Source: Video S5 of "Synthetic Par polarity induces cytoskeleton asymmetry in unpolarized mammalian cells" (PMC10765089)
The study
The authors build two-component designed protein arrays on the outside of cultured cells. B(c)-GFP binds an anti-GFP nanobody on a transmembrane construct, then A(d) links it into flat hexagonal clusters. They use the arrays to control where chosen proteins sit at the cortex during division.

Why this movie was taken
To follow individual arrays on a rounded cell. It is most likely a mouse NIH/3T3 fibroblast held in mitosis with 30 nM nocodazole for 12 h after array assembly, then filmed live by oblique plane light sheet microscopy. Volumes were deskewed and shown as maximum intensity projections. Bright spots on a black-to-red-to-white scale are array signal (probably GFP). Later frames show coloured lines on black, which appear to be computed 3D array trajectories; the meaning of the colours is not stated. The printed clock reads 0 sec in the first frame and 305 sec in the last; it may restart between views. Scale bar length is not given. The file has no descriptive caption, so cell treatment and any fused protein are inferred.

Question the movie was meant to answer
How do individual arrays move over the surface of a rounded cell, and do they keep their positions relative to one another?

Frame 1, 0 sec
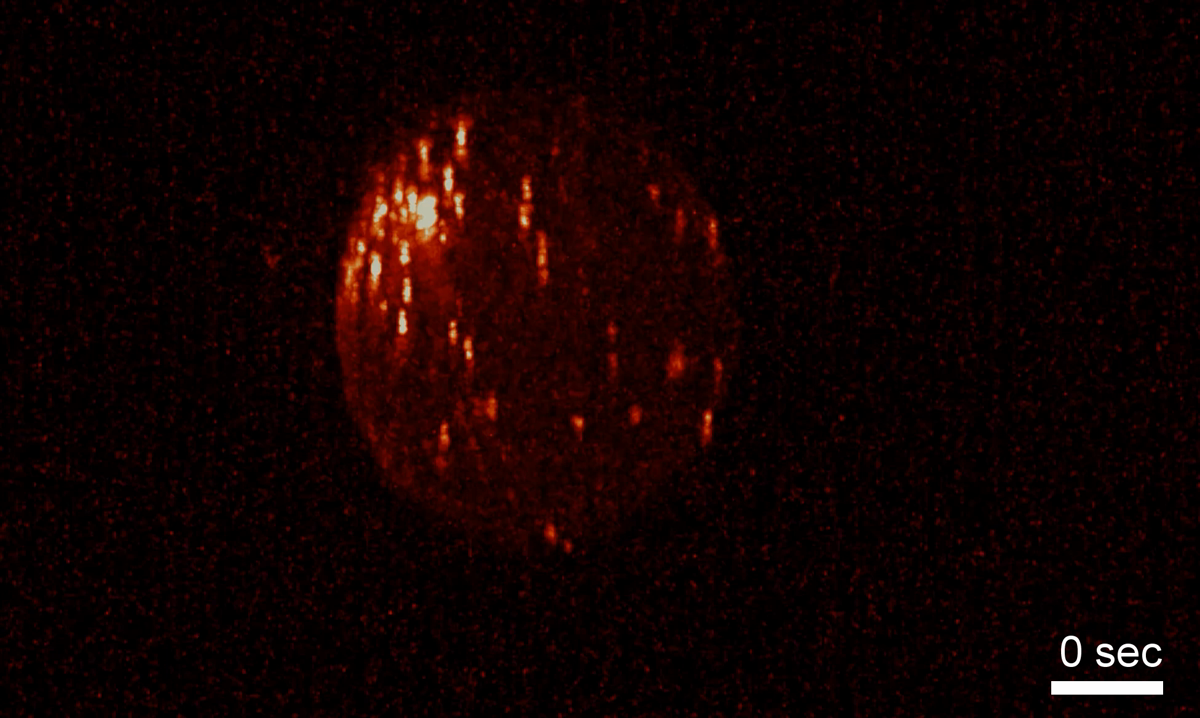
The cell is rounded, with flat protein arrays scattered over its surface and crowded on one side. Each array is a lattice in which A(d) links B(c)-GFP held by transmembrane anti-GFP nanobodies, so one patch is tethered through many membrane anchors. Those anchors sit above the actomyosin cortex, the contractile actin and myosin II layer that, in other mitotic cells, stiffens while rising internal pressure rounds the cell. If this cell is held in nocodazole as inferred, it lacks spindle microtubules and the checkpoint keeps it in mitosis, but its cortex can still contract and flow.

The near-circular outline fits mitotic rounding, although no chromosome label confirms the stage. A faint haze fills that outline, probably unclustered GFP plus background, while discrete bright spots mark arrays. Most sit in a dense group around one very bright patch, perhaps several arrays unresolved; the rest are sparse. This could reflect earlier cortical flow or uneven assembly, and unequal detection across the cell could exaggerate it. The spots' shared elongation is probably optical, and projection merges near and far surfaces.

The test is whether arrays wander independently, as in membrane diffusion, or move together, as expected if the cortex carries them or the whole cell turns. One frame cannot tell.

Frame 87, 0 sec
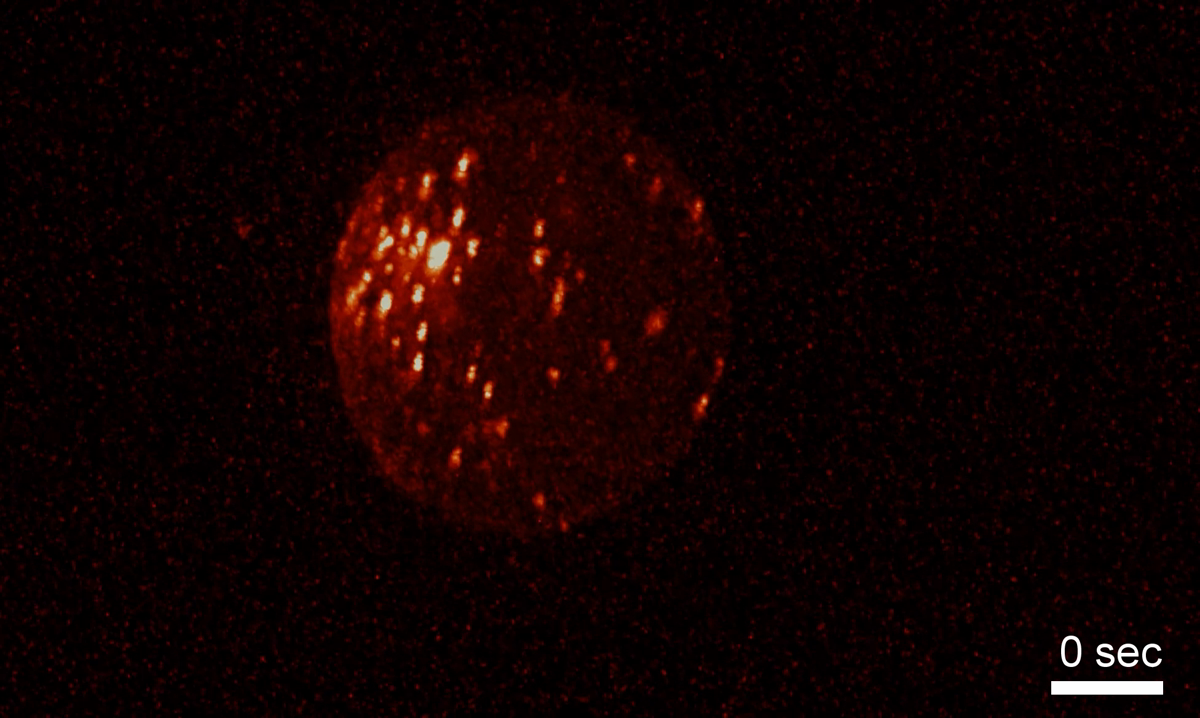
The cell itself has probably not moved: the clock stays at 0 sec, so the display is most likely tilting one captured volume, and none of this motion can be read as diffusion, cortical flow or cell turning. The arrays separate into two sets sliding smoothly in opposite directions. The crowded group, the patch and the few arrays beside it shift one way, while the sparser arrays shift the other, as expected for opposite faces of one rounded surface. A faint spot outside the cell shifts too, which argues against surface flow.

The tilt therefore shows that the arrays are shared very unevenly between the two faces, with the crowded group on one. The opposite face carries fewer, dimmer arrays, either because less array assembled or remained there or because its signal is detected less well. The arrays' streaks shorten together as the angle changes, strengthening the view that their elongation is optical. Whether arrays keep their spacing over time remains untested.

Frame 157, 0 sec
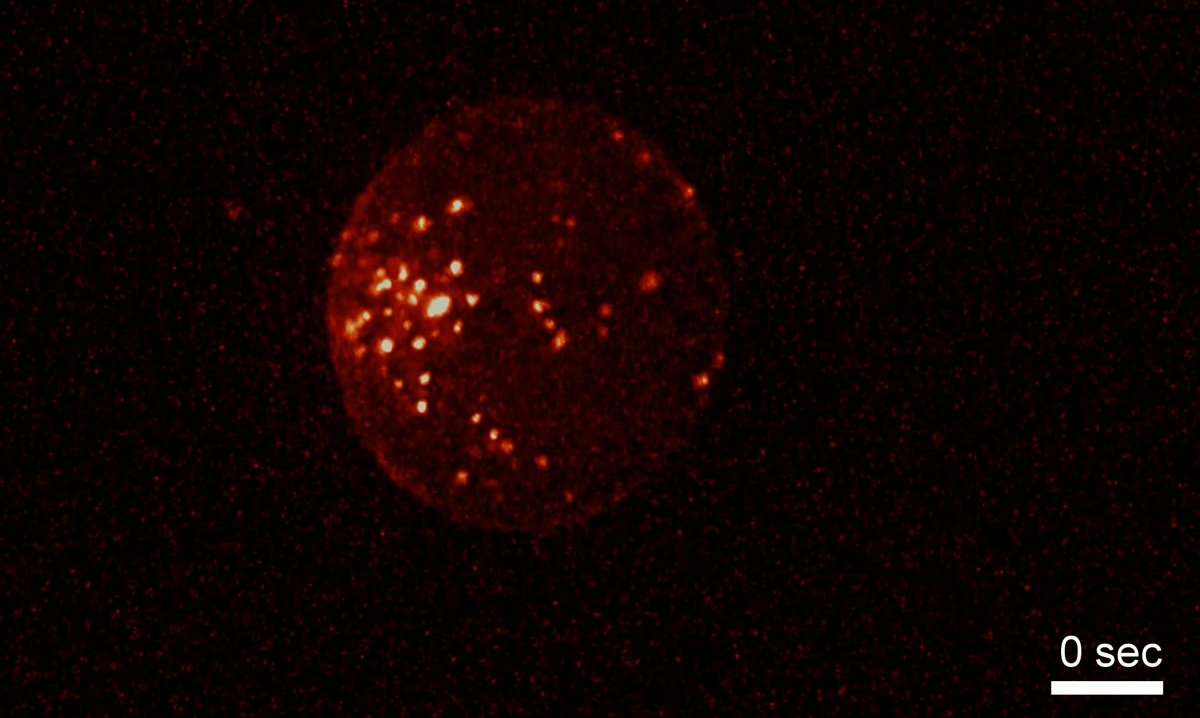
The cell still gives no evidence of array movement: the clock remains at 0 sec, and the smooth opposite shifts of its two faces fit continued tilting of one volume. Arrays near the outline shift less than many nearer the middle, as expected for spots on a curved shell, so most lie at the surface rather than in internal vesicles. One dim spot well inside the outline is an exception: it shifts only about a fifth as far as the far-face array that slides past it, so it probably sits at mid-depth, inside the cell.

The changed angle makes the arrays compact and nearly round, so most are probably near or below the resolution limit and their true size and hexagonal order cannot be read here. The brightest patch stays distinctly larger than its neighbours, so it is either an unusually large array or several packed together. Near the middle, a dim array from the sparse face slides up beside arrays of the crowded face. They only overlap in projection, so this is not clustering or fusion. It shows why the arrays' spacing must be followed in 3D once time advances.

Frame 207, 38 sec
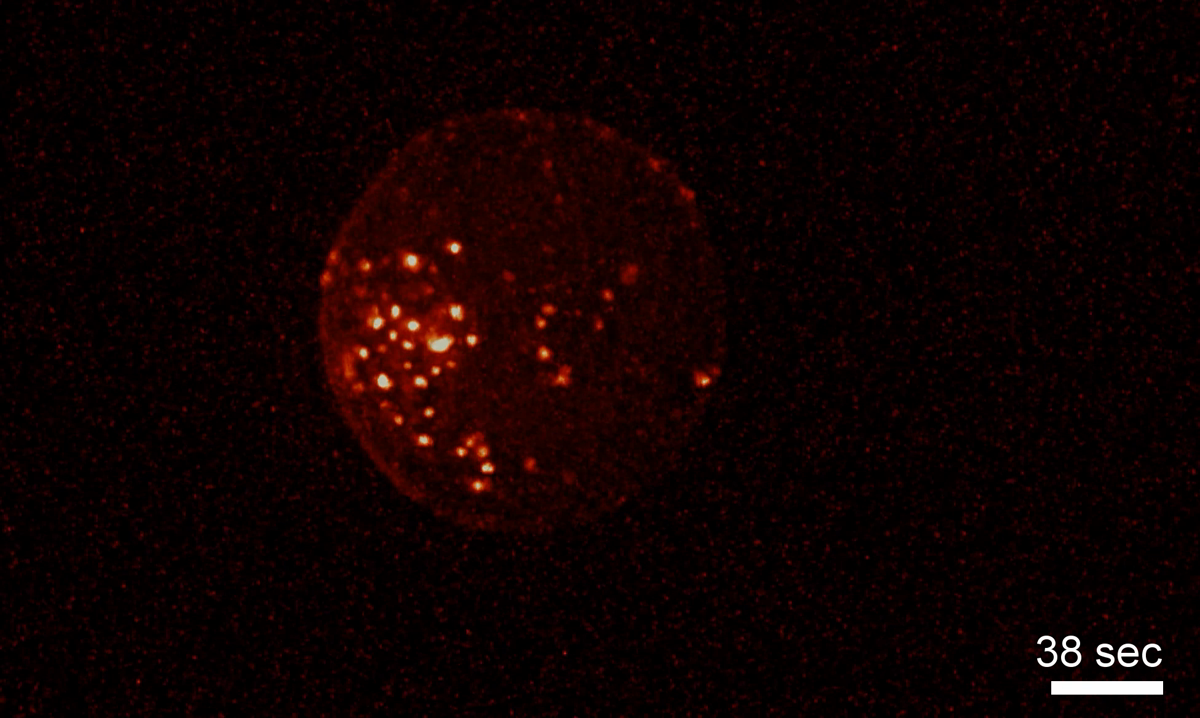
The cell is now being followed in time, and the arrays of its crowded face move together while mostly keeping their places relative to one another. The view finishes tilting before the clock leaves zero, so this motion is real. By 38 s most crowded-face arrays have moved about 4% of the cell's diameter toward its lower side, whereas the outline has shifted only about 1% and the few clear far-face arrays barely move in that direction. Cortical flow on one side, carrying tethered arrays, could do this; turning of the whole cell about its centre should drive the far face back the other way, which is not seen.

Local shuffling adds to the shared drift. Soon after the clock starts, arrays in the string below the crowded group draw closer and rearrange, and a close pair near the middle of the cell changes its orientation. The brightest patch also becomes lobed and smaller, favouring several packed arrays over one rigid lattice. Overlap in projection could contribute to each change.

Limited wandering around a largely preserved pattern suggests slow diffusion. Many membrane anchors probably add drag, and coupling to the cortex may restrain the arrays further, but these frames cannot separate the two.

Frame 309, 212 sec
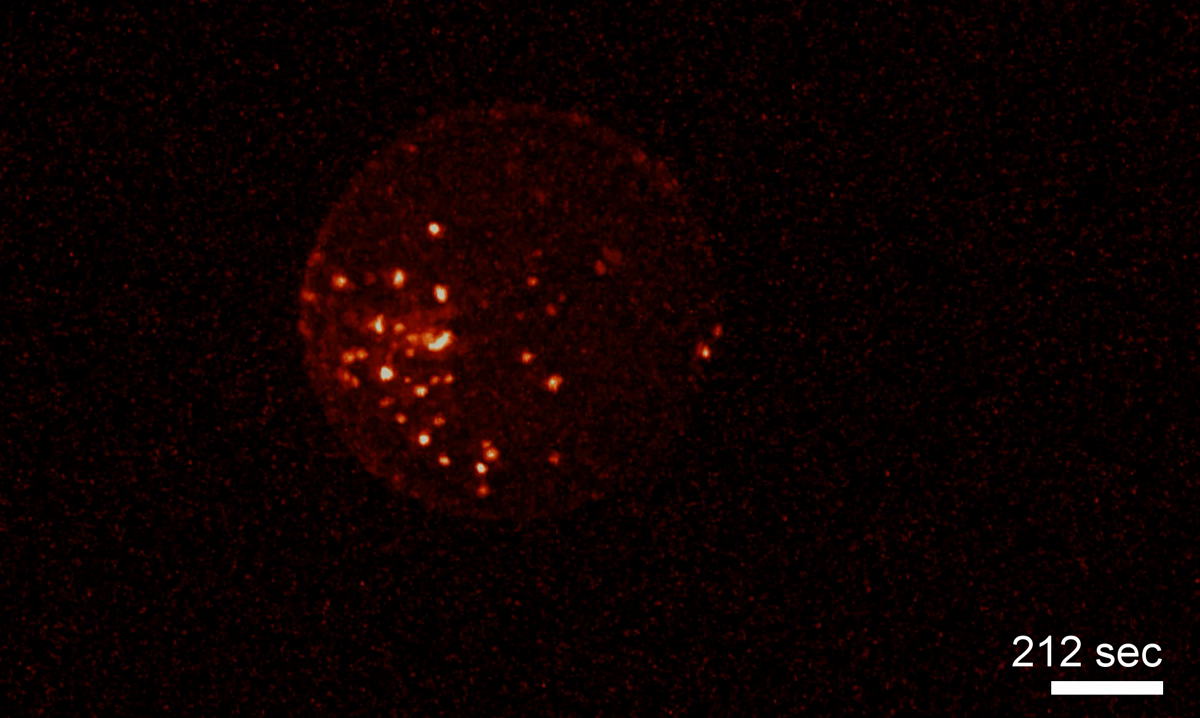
The crowded-face arrays keep drifting together and also move relative to one another, so they are not fixed to a rigid shell. By about 89 s their shared descent has reached about 7% of the cell's diameter, against about 2% for the outline, while the clearest far-face arrays have hardly descended. After that the drift stops, and by 212 s many have begun to move back. On top of this, the two upper arrays of the crowded group spread apart by about a third between 38 and 97 s, then hold their spacing. Lower down, one array leaves the string while dim, loose signal beside it becomes a compact spot.

The crowded and sparse regions nonetheless persist, which argues against strong, sustained flow sweeping arrays across the cell. A limited regional shift of the cortex with slow local diffusion on top fits better; membrane drag and passing contact with the cortex probably both slow the arrays. A pair at the far rim shifts along the outline together, so weak flow or slight cell turning there remains possible.

The brightest patch keeps changing shape, and a small neighbour becomes indistinguishable from it; overlap or contact is as likely as true lattice fusion.

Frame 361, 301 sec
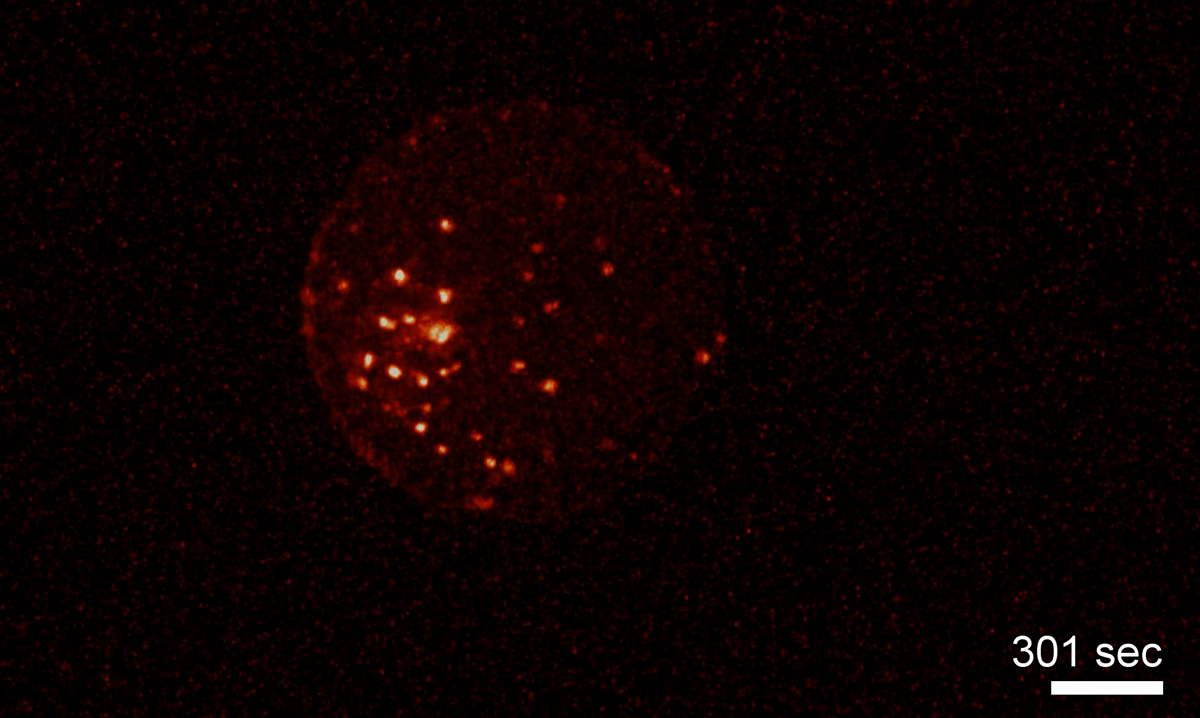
The arrays keep wandering locally and so do not hold fixed positions, yet the cell's crowded and sparse regions survive to 301 s. The lower string shows this best: by 237 s its outermost array has moved toward the rim, while arrays just above it in the crowded group edge the opposite way. Slight cell turning could add shared drift, but not that divergence. The far-rim pair slides a little farther along the outline with its spacing kept, so weak local flow there remains possible.

Many arrays shift only about 3% of the cell's diameter in 89 s. If the cell is 15–20 µm wide, that is roughly half a micrometre, far slower than single membrane proteins usually diffuse; many anchors and cortical contact probably add drag.

The brightest patch becomes compact, then elongates and shows lobes again, favouring loosely packed arrays over fusion. Near the crowded edge, two dim arrays converge into one brighter spot by 301 s; joining and overlap look alike here.

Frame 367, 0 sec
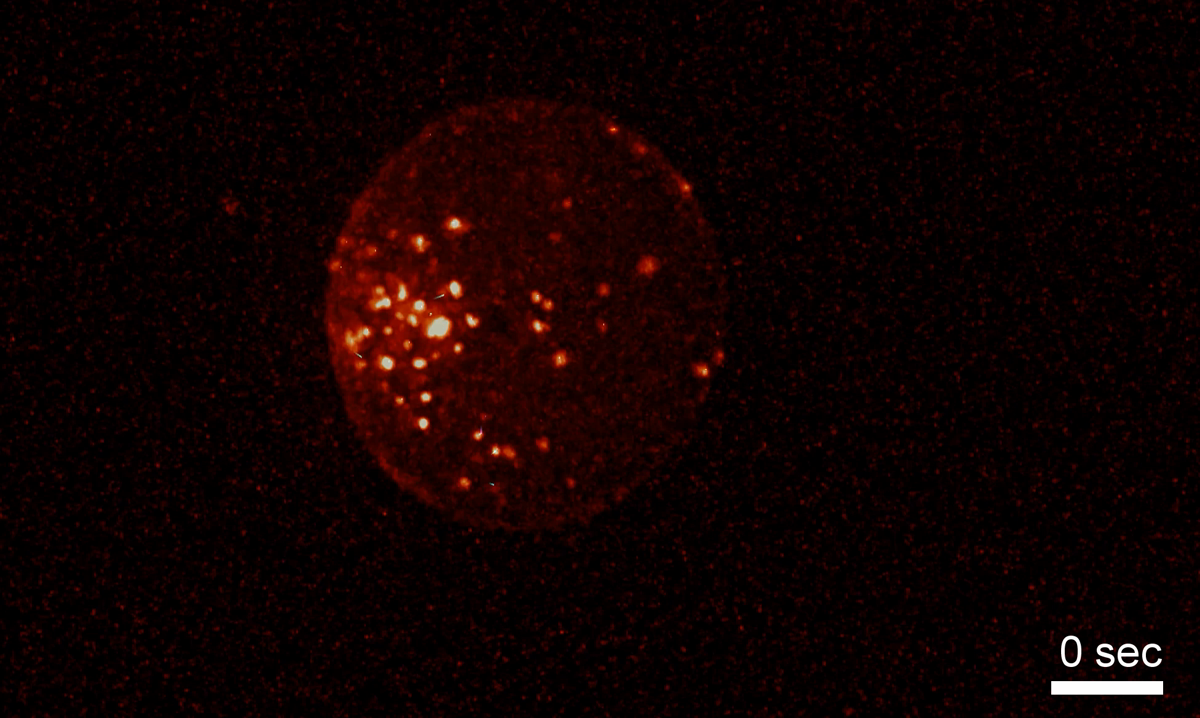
The cell has not jumped back to an earlier state: the clock reaches 305 s and returns to zero, replaying the same recording. The image shown at 305 s repeats that at 301 s, so the last step says nothing about array movement. The viewing angle matches the earlier zero-second view, so start and end can be compared directly. The crowded and sparse regions persist over about five minutes, and the brightest patch ends close to where it began. The far-rim pair shifts along the outline by only about 4% of the cell's diameter with its spacing nearly kept, whereas arrays in the crowded group are rearranged. That net result hides the larger out-and-back drift in between, and fits slow local wandering with only limited shared motion.

The arrays and haze are brighter at the start; the haze has lost about 40% by the end, so GFP probably bleaches during filming. This weakens my earlier reading of the brightest patch: its shrinkage and lobes may partly reflect lost saturation rather than arrays loosening. Bleaching could also hide dim arrays, so fewer visible spots need not mean merging.

The thin pale marks beside some arrays are probably computed tracks, not cell structures.

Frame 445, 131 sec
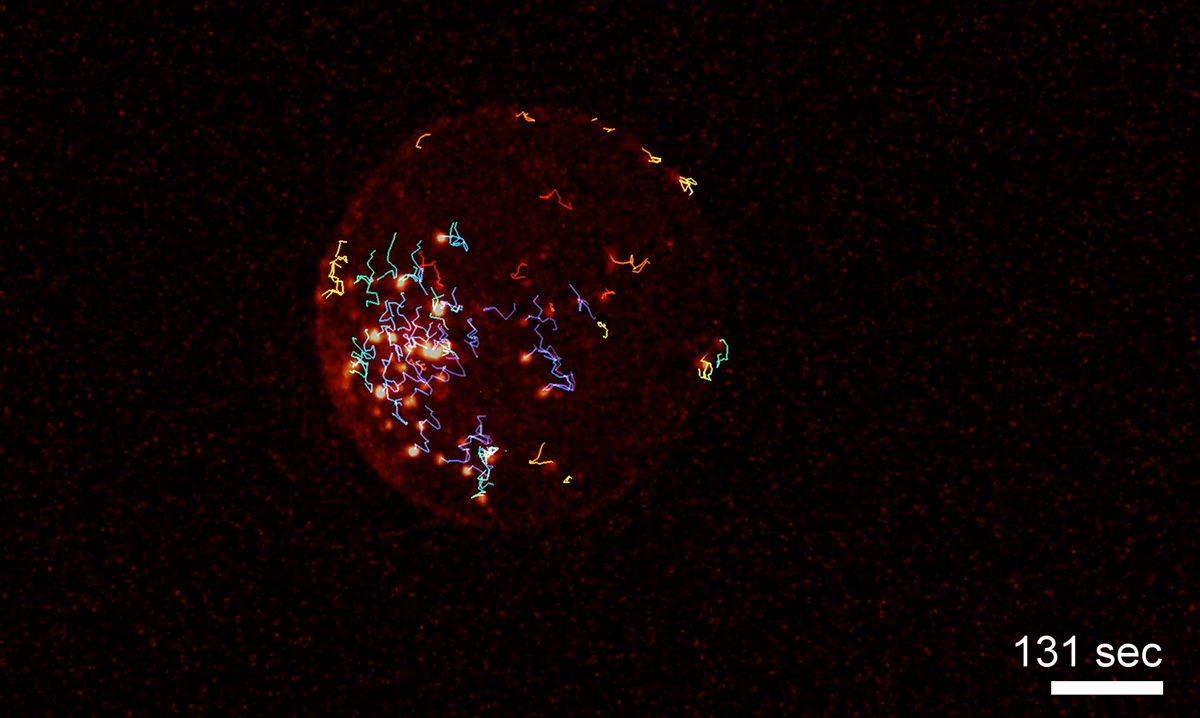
The crowded face's arrays combine individual wandering with a substantial shared motion. Until about 89 s, many travel along roughly parallel, similarly kinked paths toward the cell's lower side, so neighbours partly keep their arrangement. They are not rigidly fixed: the two upper arrays of the group spread apart, while those in the lower string change order.

The completed tracks stay put, which confirms that the view is not tilting and the tracked motion is real. Arrays on this face descend by about 6–7% of the cell's diameter, against about 2% for the outline, while upper and far-rim arrays move much less. The clearest far-face arrays move only about 1% in that direction, and one hardly moves at all. Turning about the cell's centre would carry the far face back by a similar amount, so it cannot explain the drift alone. Regional cortical flow carrying the tethered arrays fits better, perhaps with some pivoting of the cell about its far side; neither the cortex nor the cell's attachment is labelled.

From 89 to 131 s, arrays of the crowded face and the far rim and, to a lesser extent, the outline shift sideways together, so that phase probably includes whole-cell drift.

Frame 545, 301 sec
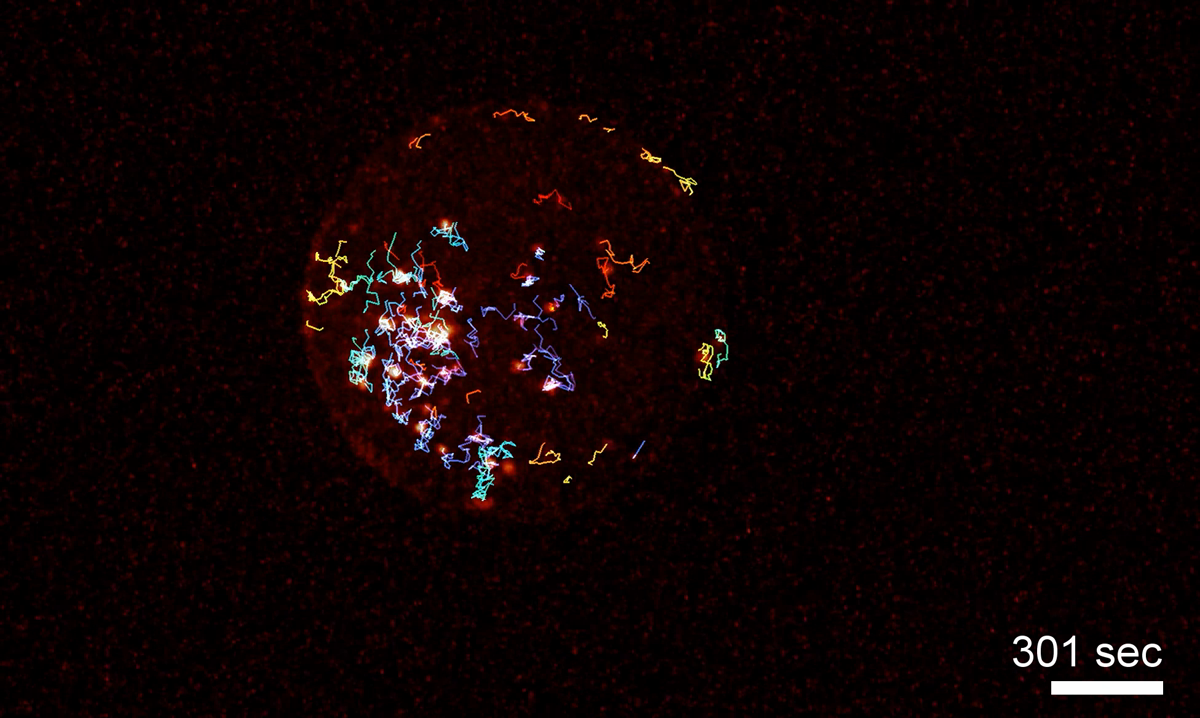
The arrays' downward drift does not continue. Between 131 and 301 s, many on the crowded face wander back part of the way, so their tracks fold into knots instead of lengthening in one direction. The brightest patch and an array in the lower string each climb by about 5% of the cell's diameter, more than the outline rises, while neighbours keep making smaller individual detours.

This reversal weakens my case for steady regional flow: sustained cortical transport should keep carrying arrays onward. A cortex that shifts back and forth fits better, with slow local diffusion on top. Rocking of the whole cell may contribute, but one far-face array stays almost still throughout instead of mirroring the crowded face. Around 186–216 s the outline also moves sideways by about 2%, so some sideways steps are whole-cell drift.

The crowded and sparse regions persist. On the sparse side, one far-face array climbs by about 8% of the cell's diameter between roughly 160 and 230 s, until it lies beside a dimmer neighbour, then moves partly back. Both spots can still be told apart, so this is real movement rather than mistaken linking, and it shows that a far-face array can travel on its own. Short new tracks probably mark late detections as the signal dims, not new array assembly.

